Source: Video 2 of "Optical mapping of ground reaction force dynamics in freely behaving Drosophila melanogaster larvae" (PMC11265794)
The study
The authors ask how soft-bodied, legless Drosophila larvae interact with the ground as they crawl, combining optical maps of the forces on a soft substrate with tracking of body landmarks.

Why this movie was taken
It belongs to the tracking part; no force is measured here. A freely behaving second-instar wildtype larva (Canton S), about 1 mm long, is filmed in brightfield from its ventral side through clear 0.5% agarose, at 60 frames per second. The ventral surface carries repeated bands of denticles, each made of several rows. Layout: left, brightfield image; middle, the same image with coloured dots on manually tracked points; right, the dots alone. The caption gives 33 points; they include ends of bands and their front and rear rows. The meaning of the dot colours is not stated. The caption covers forward and backward waves; the opening card reads "Real Time, Forwards Waves". Whether other sections are slowed is not known. No clock is visible in the frames seen. Scale bar 200 µm.

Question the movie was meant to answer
How do the denticle bands, and the rows within each band, move relative to one another during a crawling wave?

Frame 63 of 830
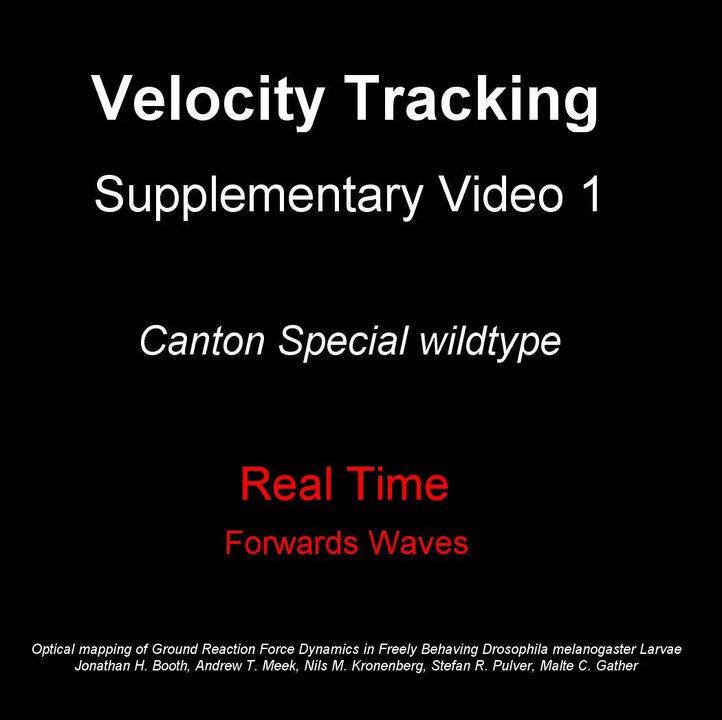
A Drosophila larva crawls without legs or a rigid skeleton: segmentally repeated body-wall muscles pull on a flexible cuticle, and the fluid-filled body cavity passes pressure between segments. On the ventral surface, the epidermis has built bands of denticles, small hardened cuticle projections in several rows, which probably help the larva grip the substrate. From other work, motor circuits in the ventral nerve cord drive forward crawling as a wave of contraction running from tail to head. Sensory feedback from the body wall speeds the wave, and the gut and other viscera slide forward partly out of step with the body wall. Each segment must release the ground, move and plant again while its neighbours hold; in backward crawling the wave runs the other way.

Tracking the ends of the bands and their front and rear rows will test whether each band moves as a rigid plate or its rows lift and land in sequence, as they would if the cuticle folds or rolls between them. It measures motion, so grip and force can only be inferred.

The larva is not yet in view: this title card only announces a Canton S animal making forward waves in real time, so its posture and wave phase remain unknown.

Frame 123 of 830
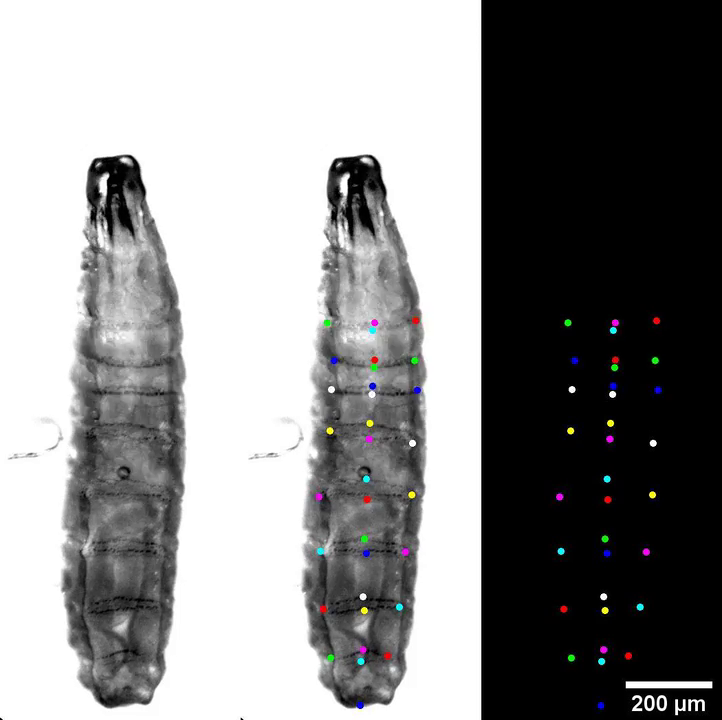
The larva appears to be caught partway through a crawling cycle, with contraction concentrated in its anterior abdomen. With the dark mouthparts marking the head, the second and third tracked bands lie only about 65 µm apart, while bands farther back are about 120–135 µm apart. Shortening of the longitudinal muscles there would draw neighbouring bands together. The long rear segments could already have relaxed and replanted after a forward wave passed, but this first view of the animal cannot give direction.

The bands themselves also differ. The front and rear rows sit about 20 µm apart in the three front bands, where the third looks like one dark line, but up to nearly 50 µm apart in the fifth. Cuticle folding may be bringing the rows together, although bands also differ in built-in width, so the same band must be followed over time. Four points on each of eight bands, probably A1–A8, plus the tail make that possible.

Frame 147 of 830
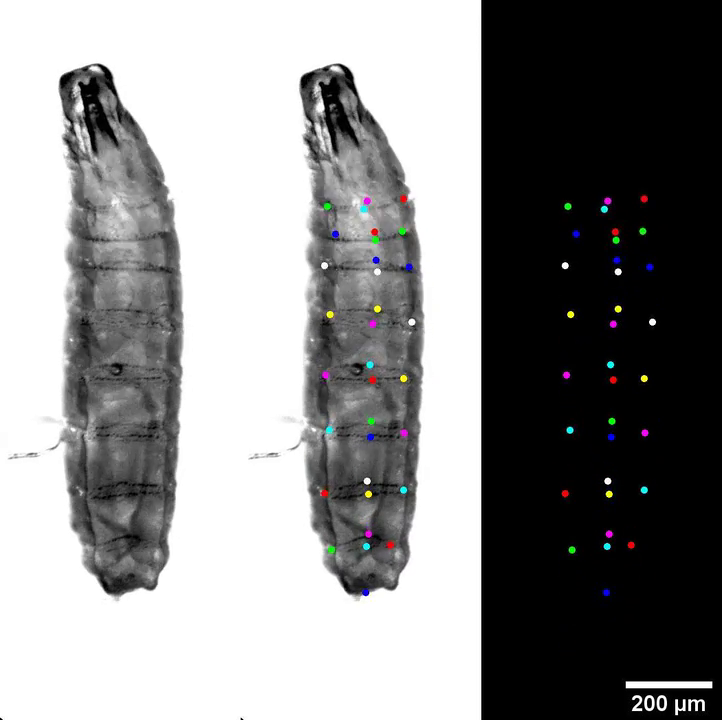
The larva completes most of a forward stride, settling the direction question: contraction runs from tail to head. The previous wave clears first, carrying band three about 65 µm forward before it plants at about frame 127. The dark internal body and then the tail start before band eight. By frame 135 the rear bands bunch while that body has slid about 230 µm, from just ahead of the fifth band to beside the third, though bands four and five have barely moved. This fits visceral pistoning, with shortening rear segments pushing the viscera and body fluid forward, probably helping the head extend.

Bunching then passes through the middle bands into the front ones. The first two bands hold still during frames 131–139, before the wave arrives, and the eighth holds from about 141, after it passes, so planted segments probably anchor moving ones. The bands finish about 270 µm or more ahead, near their starting phase.

Rows do not behave as rigid plates: the third band opens from about 20 to 40 µm as the earlier wave leaves it, then narrows again as the next reaches it. In the seventh, the rear row advances first, nearly meeting the front row before they separate, supporting cuticle folding over fixed band width.

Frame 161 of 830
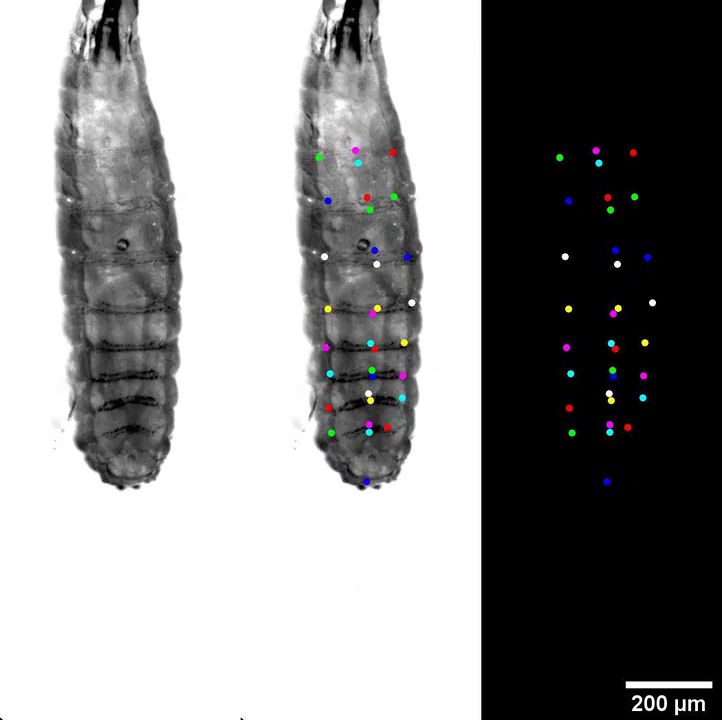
The larva hands straight over from one forward wave to the next. As contraction leaves the first two bands, by frame 152 the tail and eighth band are already advancing, while bands three to six hold, probably anchoring both moving ends. The head lunges forward with the tail, and the dark internal body slides from the fifth band to the third by frame 156, before bands four and five move, strengthening the case for visceral pistoning.

The new wave shows the row sequence clearly. In bands seven, six, five and four, at about frames 152, 156, 159 and 161, the rear row closes on a front row that has hardly moved. The fourth band's gap falls from about 35 to 13 µm. So the cuticle probably folds or rolls up from behind, with the front row the last to leave its place, though lifting itself cannot be seen from below. The first two bands' rows spread again after contraction left, so the folding is reversible.

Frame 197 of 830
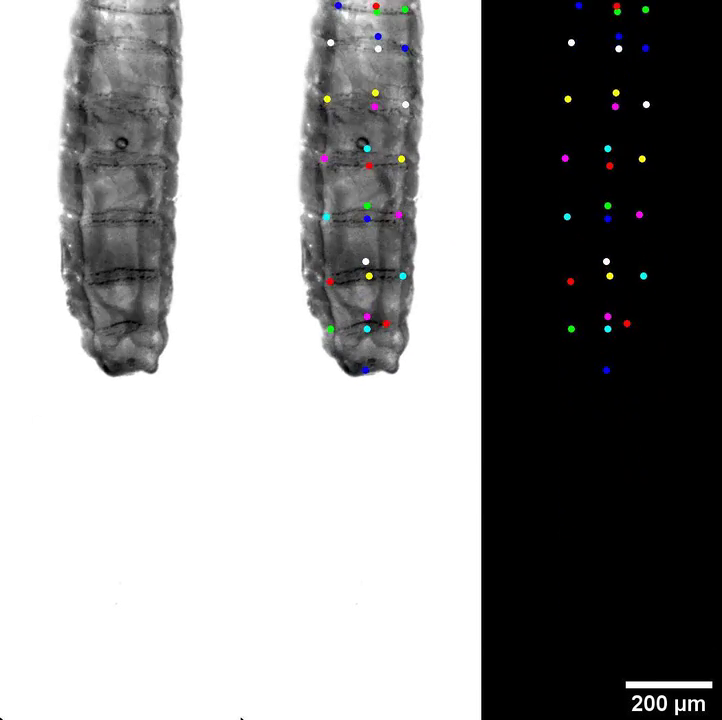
The larva finishes one forward wave and runs most of the next, with a stereotyped rhythm: contraction fills bands five to eight at frame 185, much as it had at 161. The waves overlap again. At frame 173 the first two bands are still bunched, yet the tail has already moved about 70 µm while band eight still holds. The tail then holds from about 184 and band eight from about 188, probably anchoring the segments contracting ahead.

The dark internal body repeats its forward-and-back sliding. It slips back about 45 µm by 167, turns forward at about 168, just before the tail, and surges about 300 µm by 185. With the tail planted it slips back about 55 µm by 194 as the body wall passes over it, then starts forward again by 197 while the tail still holds, leaving it just ahead of band five. Starting before the tail suggests that a push from the tail is not the only drive.

Row folding is reversible along the body: between frames 161 and 197 band five reopens from about 14 to 40 µm and bands four, six and seven to about 30, while band two closes from about 29 to 15 as contraction reaches it. Elastic cuticle and returning fluid pressure probably help reopen them. The head has left view.

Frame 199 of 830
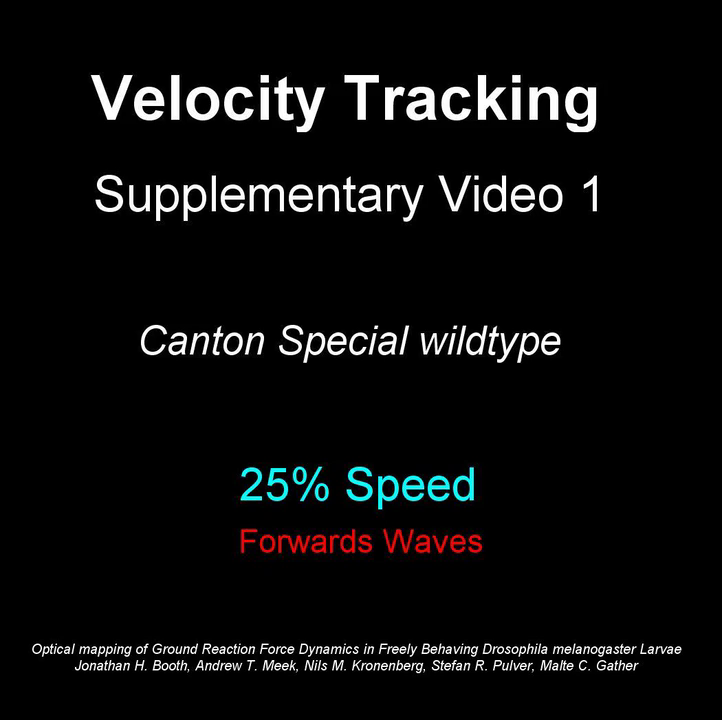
The larva is out of view, so nothing new can be said about its behaviour: this card announces forward waves again, now at quarter speed, and does not say whether they are the same strides. The jump from the last view is an edit, not a pause by the animal, which was still mid-wave with contraction near its front bands.

Slower playback should resolve the handovers that were brief in real time. A stride there repeated about every 24 frames, so a similar one should now take nearly 100, and slower motion will not mean a weaker or slower motor rhythm. The points to test are whether the tail and internal body start before band eight, and whether each band's rear row always closes on a still-planted front row, as folding of the cuticle from behind predicts.

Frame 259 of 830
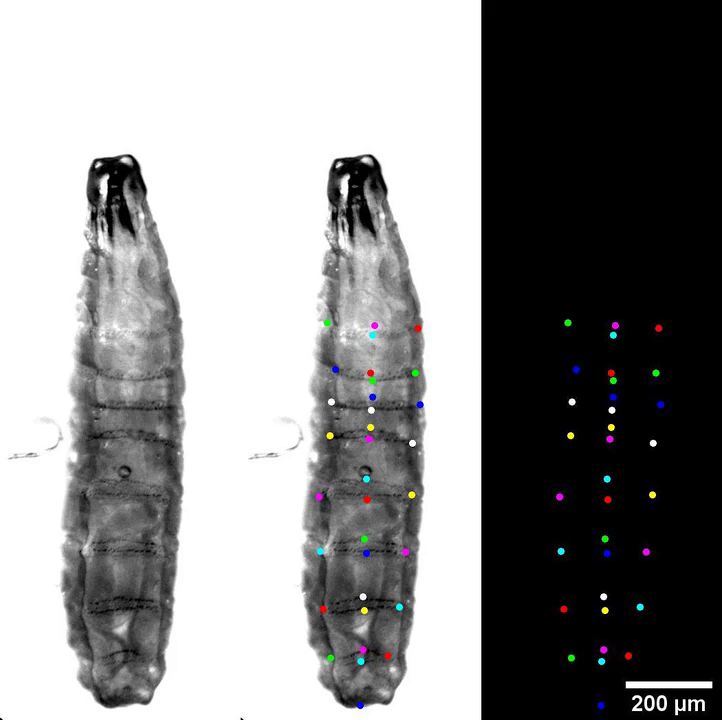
The larva returns mid-stride, with the contraction now in its anterior abdomen. Bands two, three and four lie only about 60–70 µm apart, against 120–135 µm between the bands farther back, so two neighbouring segments are short at once. In the forward waves seen earlier, this is late in the stride, when the rear segments have relaxed and replanted.

Measured against its own earlier range, each band's row gap fits reversible folding. Band five is wide open at nearly 50 µm, while band four is only about half open at 28, against the 45 µm it reached around frame 128; bands two and three, at about 18 and 30 µm, are also between their extremes. A single posture cannot show which gaps are closing.

The dark internal body sits just ahead of band five, as it did before its earlier forward surge. Bands five to eight, the tail and that body lie where they lay in the first real-time view, with only the front bands slightly earlier in the stride, so these are almost certainly the same strides replayed, and agreement between them would not be independent evidence.

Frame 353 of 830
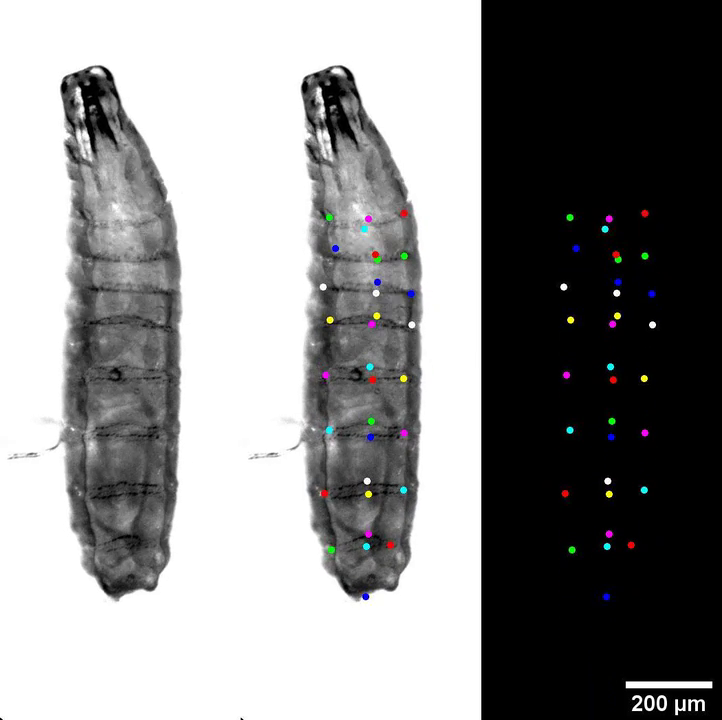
The larva completes one forward stride and returns to nearly its starting phase about 250 µm ahead, in roughly the 100 frames expected of a quarter-speed replay. The dark internal body turns forward first, by about frame 267, then the tail; by frame 275 they have advanced about 35 and 20 µm, while band eight has barely moved. At that time the head tip stays nearly still as the front bands draw up behind it, so the mouth hooks are probably anchored. The head then extends as the tail and dark body surge, consistent with pistoning, before the body slips back about 40 µm after frame 323.

Row folding from behind now holds from band eight to band four: each rear row leaves about 4–8 frames before its front row (band seven 285 against 293, band five 307 against 315). Bands eight, seven and six close to about 15 µm before the front row has moved more than about 5. In bands three to one the lead is only 2–4 frames, close to what can be resolved.

Reopening is the reverse. Each rear row also stops first: from about frame 323 band eight's rear row holds while its front row moves forward about 20 µm, and bands seven and six do the same by 345. The rear probably replants first and the cuticle unrolls ahead of it.

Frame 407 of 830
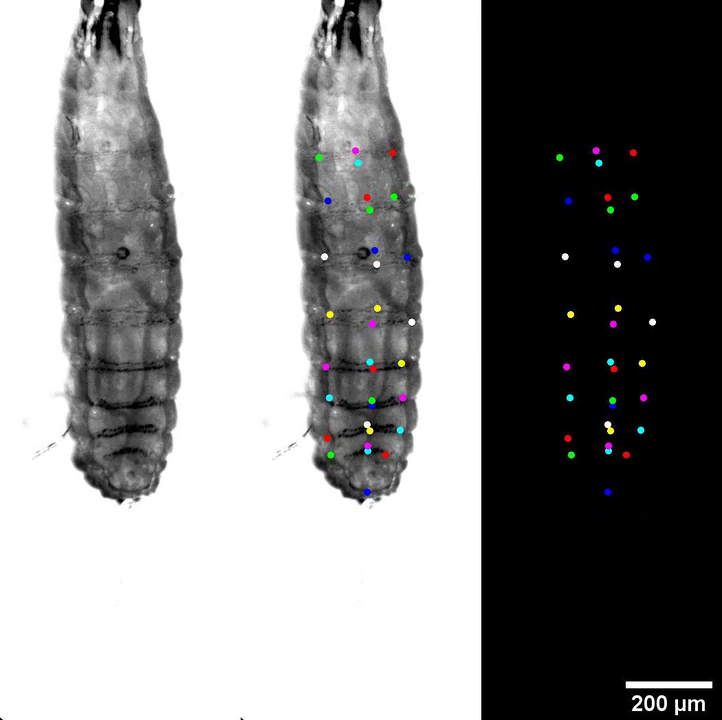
The larva finishes one forward wave and carries the next into its mid-abdomen, leaving the rear bands about 50–90 µm apart instead of 120–140. The waves overlap: at frame 362 the front bands are still drawing up behind a nearly stationary head, probably held by its mouth hooks, while the tail and dark internal body have begun to move.

By 371 that body has advanced about 75 µm and the tail 40, yet band eight has not moved. The body outruns the tail, so pistoning is not a rigid push from behind; fluid displacement or a pull from the lengthening front probably adds to it.

The rows again fold from behind. In band eight the rear row has moved about 10 µm by frame 373 while the front row is still in place. The rear row closes on a stationary front row in bands seven (380) and six (398); in band five it moves about 25 µm against 6. Band four shows the reverse by 362, its front row advancing while its rear row holds, which supports rear-first replanting.

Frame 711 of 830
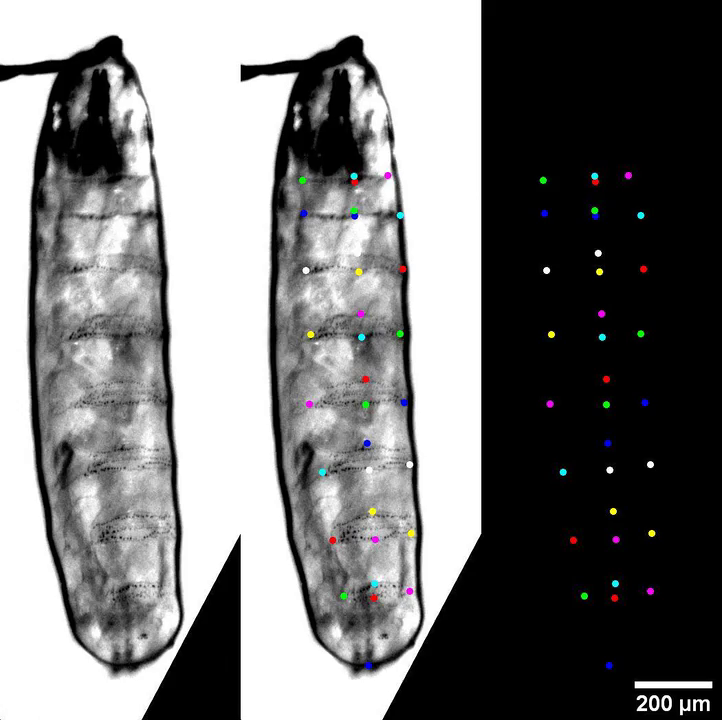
Since the last view the larva has finished its forward strides and then, in another clip, run a backward wave. The forward replay goes on to frame 559: the dark internal body turns forward at about 443, the tail at about 449 and band eight only after 460. Rear rows again leave before front rows, by 12 frames in band seven and 8 in band six.

The real-time backward section (621–649) reverses this. The head withdraws first, and bunching passes from bands two to four (629) to four to six (633) and then six to eight (637), while the head re-extends. By 649 a second wave has drawn the head back again.

The larva at 711 is back in the posture that opened that section, so quarter speed replays the same wave. It is extended, with the mouthparts close against the first band; bands one and two lie about 80–90 µm apart, most bands behind about 140–170. Rows sit 10–15 µm apart in bands one and two, about 43 in band three and 54–65 in bands four to seven, so the front bands may be folded or simply narrow. If folding follows travel direction, each front row should close on a still-planted rear row; rear-first closure would instead point to a fixed property of the band.

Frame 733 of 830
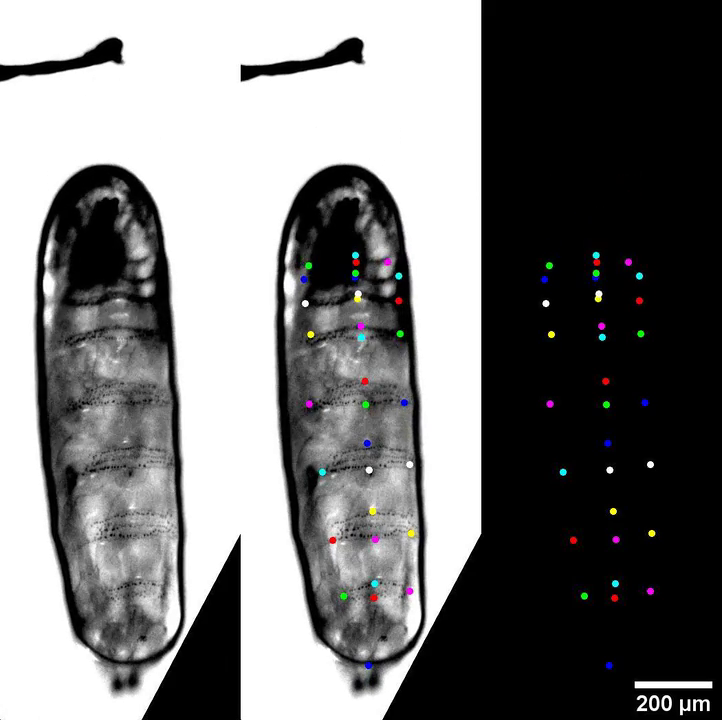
The larva is running the backward wave. Its head withdraws about 240 µm while bands five to eight and the tail landmark stay put, and the shortening spreads tailward: segments between bands one and four are compressed, but the rear row of band four has not yet moved toward band five. The mouthparts start first, sliding past band one by frame 718 when that band has barely moved, so the end facing away from travel leads, as the tail did in forward waves.

Folding reverses with travel. In band three the front row moves about 26 µm by frame 723, closing on a stationary rear row, before both move; in band four it has moved about 28 µm while the rear row holds. This argues against fixed rear-first closure. Bands one and two were equally narrow before moving, so whether they were folded at the start is uncertain.

The posterior spiracles protrude about 40 µm farther behind the anchored tail, probably pushed out by displaced body fluid. This suggests pressure reaches the rear before the wave does.

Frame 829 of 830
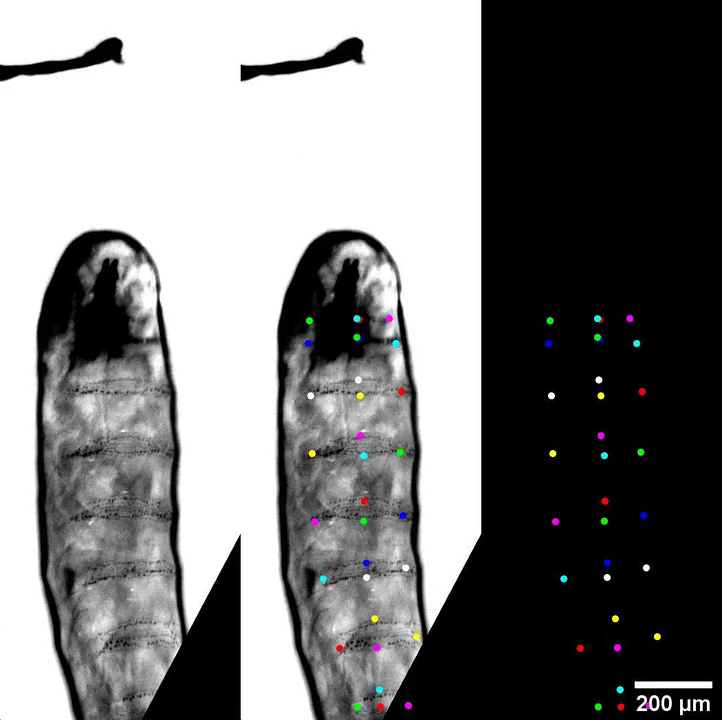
The larva completes one backward wave and begins the next. Bunching passes from bands two to four (frame 749), through four to six (765), into six to eight (781). By frame 829 bands seven and eight sit about 250 µm tailward of where they began. Behind the wave, the head re-extends more than 200 µm, probably as relaxing front segments refill with displaced fluid.

By 765 the tail has moved about 15–20 µm rearward while band eight holds, so the leading end extends before the wave arrives, consistent with hydraulic pushing. The handover overlaps too: by 797 the head withdraws while the rear is still bunched. It then slides across a nearly stationary band one by 813, bands one to five probably serving as anchors.

Front-first folding recurs: band five's front row moves about 50 µm against 15 for its rear by 749; in the new wave band two's moves about 40 against 17. In bands three to seven the front row also stops first, 6–10 frames before the rear row, which moves on and reopens the band. That mirrors rear-first replanting in forward waves. Band two had reopened to about 28 µm or more, so it was probably folded at 711 and 733; band one rests at about 12 µm, so its narrowness is probably built in. Row movement therefore follows wave direction.

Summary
The larva crawls by passing body-wall contraction from segment to segment while segments elsewhere stay put, probably as anchors, and body fluid and viscera shift inside. In the real-time forward strides (frames 123–197), contraction travels tail to head; each stride carries the bands about 265 µm and repeats about every 24 frames. A dark internal body and then the tail start before band eight, and the next wave begins before the front bands finish. The quarter-speed section (259–559) replays the same strides, so it adds timing detail, not independent evidence. The backward wave is likewise shown in real time (621–649) and replayed at quarter speed (711–829): the head withdraws first, contraction travels tailward, the front re-extends behind it, and a second wave begins by the end. Throughout, the rows within bands close as contraction arrives and reopen afterwards, probably because flexible cuticle folds and unfolds.

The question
The movie answers this well for movement, though for few strides. Bands advance in sequence, and their rows are not rigid plates. In forward waves the rear row leaves first and closes on a nearly still front row (band seven 285 against 293, band five 307 against 315), then also stops first, and the front row moves on to reopen the band. Backward waves mirror this: the front row leaves first (band three 721 against 727, band six 743 against 759) and stops first. So the row nearest the wave's origin moves first and replants first. Band eight follows the rule by only 2–4 frames in forward waves, and in the first bands the order is near the limit of tracking. Lifting, grip and force cannot be seen from below; the study's side-view movie shows denticle pads puckering and lifting as contraction passes, which fits folding.

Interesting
1. Viscera lead and outrun the body wall. The dark internal body slips back about 40–55 µm late in each stride, then turns forward just before the tail. By frame 371 it had advanced about 75 µm, the tail 40 and band eight none. Visceral pistoning, coupling head and tail through body fluid, is known from other work [PMC6636753], but a push from the tail alone does not explain an earlier start; a pull from the lengthening front may add to it. The movement is clear, its cause is not. Tracking labelled gut and injected beads together would help.

2. The far end extends before a backward wave reaches it: the posterior spiracles protrude about 40 µm farther by 733, and the tail moves about 15–20 µm rearward by 765 while band eight holds. Displaced fluid probably pushes it, although early local muscle activity could too. I am moderately confident; muscle calcium imaging with pressure measurement, or silencing rear muscles, would separate these.

3. Successive waves overlap (173, 362, 797). In the isolated nervous system, too, a second wave can start before the first ends, in both directions [PMC4637366], so overlap does not require the body; a model of crawling instead lets the moving tail trigger the next contraction [PMC9199175]. Both may contribute here. The overlap is clear, the mechanism a guess. Muscle and nerve-cord calcium imaging, with sensory feedback silenced, could test it.

